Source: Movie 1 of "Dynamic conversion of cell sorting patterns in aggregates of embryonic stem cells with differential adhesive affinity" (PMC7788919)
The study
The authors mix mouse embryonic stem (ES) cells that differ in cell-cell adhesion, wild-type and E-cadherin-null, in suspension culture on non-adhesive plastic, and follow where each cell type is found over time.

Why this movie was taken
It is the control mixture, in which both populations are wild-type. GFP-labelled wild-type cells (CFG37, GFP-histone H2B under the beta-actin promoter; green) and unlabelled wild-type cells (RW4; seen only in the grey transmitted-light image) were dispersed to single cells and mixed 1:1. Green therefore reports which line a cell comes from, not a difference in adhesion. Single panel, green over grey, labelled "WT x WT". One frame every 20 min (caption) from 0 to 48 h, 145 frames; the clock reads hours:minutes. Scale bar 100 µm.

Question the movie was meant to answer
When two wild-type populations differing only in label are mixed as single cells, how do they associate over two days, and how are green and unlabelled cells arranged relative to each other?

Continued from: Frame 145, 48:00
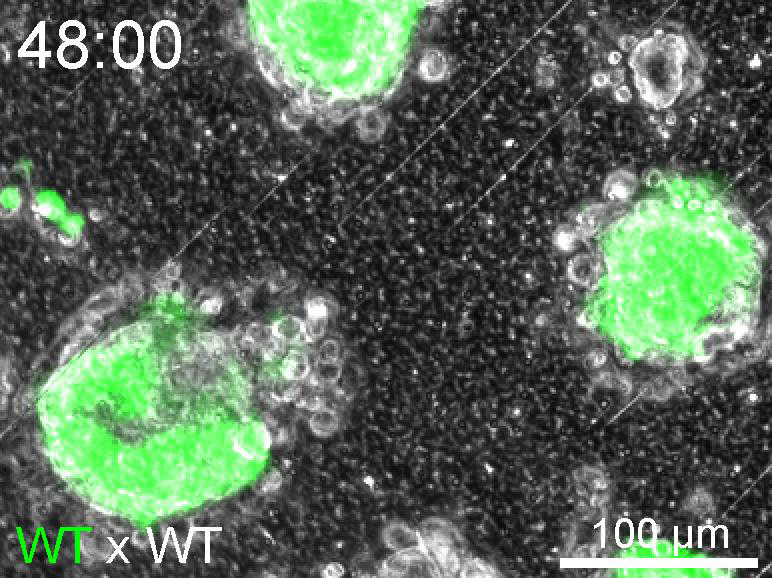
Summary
Wild-type ES cells with little to grip except each other build aggregates in steps: they stick, widen their contacts and compact, and the aggregates then fuse and round. E-cadherin and contractile cortical actin probably drive this, though neither is imaged. Singles and small clumps at 00:00 form chains and mixed groups by 00:40, and many of these gain a shared smooth rim by 06:40. By 12:40 elongated groups are rounding like slow, viscous droplets. Fusion then enlarges them: at upper right by 18:00, rounded by 21:40; on the left from 24:40 to 25:40; and at the top from 35:40, nearly round by 39:00, after one partner moved about 60 µm toward the other. Joining is selective and reversible, as some contacts separate and some aggregates briefly become angular, probably by gripping the plastic. GFP-positive cells at far left probably divide around 18:40, 29:40 and 41:20. From about 40:00 large aggregates mostly persist while small groups loosen and some cells probably die. At 48:00 a few large, mixed-lineage aggregates dominate.

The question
The movie answers this partly. Both lines clearly join the same aggregates, from 00:40 through 48:00, so label does not prevent association. Position varies: H2B-GFP cells sit centrally with unlabelled rims at 21:40, side by side with unlabelled cells at 26:20 and 36:20, and around a weakly labelled middle at 39:00 and 48:00. I see no stable inside-outside order, although unlabelled margins recur around GFP-rich balls. GFP appears as broad domains, but thick, bright aggregates viewed in one plane can hide unlabelled cells, so the movie cannot measure mixing within them. Confocal sections from the same study can: in WT plus WT-GFP aggregates at 24 and 48 h, labelled and unlabelled nuclei interleave close to randomly, with at most modest clustering, whereas mixtures with E-cadherin-null cells show larger same-label blocks. The same two lines also form a checkerboard at two days [PMC3925315]. The control outcome is therefore co-aggregation with intermixing, plus coarse differences in local proportions.

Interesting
First, H2B-GFP covers about a sixth of the imaged cell area at 00:00 but nearly three-fifths by 44:00–48:00. The lines may differ in growth or survival, or GFP-rich groups may have entered the field. Glow is the simplest partial explanation, since sections of 48 h aggregates look roughly half labelled. Low confidence in any growth difference. Count both lines by flow cytometry over time, with a death dye, and swap the label.

Second, broad same-label domains survive fusions and apparent turning, yet sections of similar aggregates look finely mixed. Local founders and clonal growth could leave coarse unevenness, and projection could exaggerate it. Moderate confidence that some domains are real, as in the half-and-half lower-middle aggregate; low in cause. Mix two colours of one parental line, track nuclei by light-sheet imaging, and block division.

Third, the central aggregate becomes cornered at 29:20–30:00 and again at 33:20–34:20, around its approach to its fusion partner. GFP-labelled wild-type aggregates in the E-cadherin-null mixture also turn four-cornered, so this is not peculiar to one culture. Brief integrin-based grip, traction and contraction could explain both shape and movement. Moderate confidence in the shape change and movement, low in mechanism. Image actin and paxillin, inhibit myosin II or integrins, or passivate the plastic.

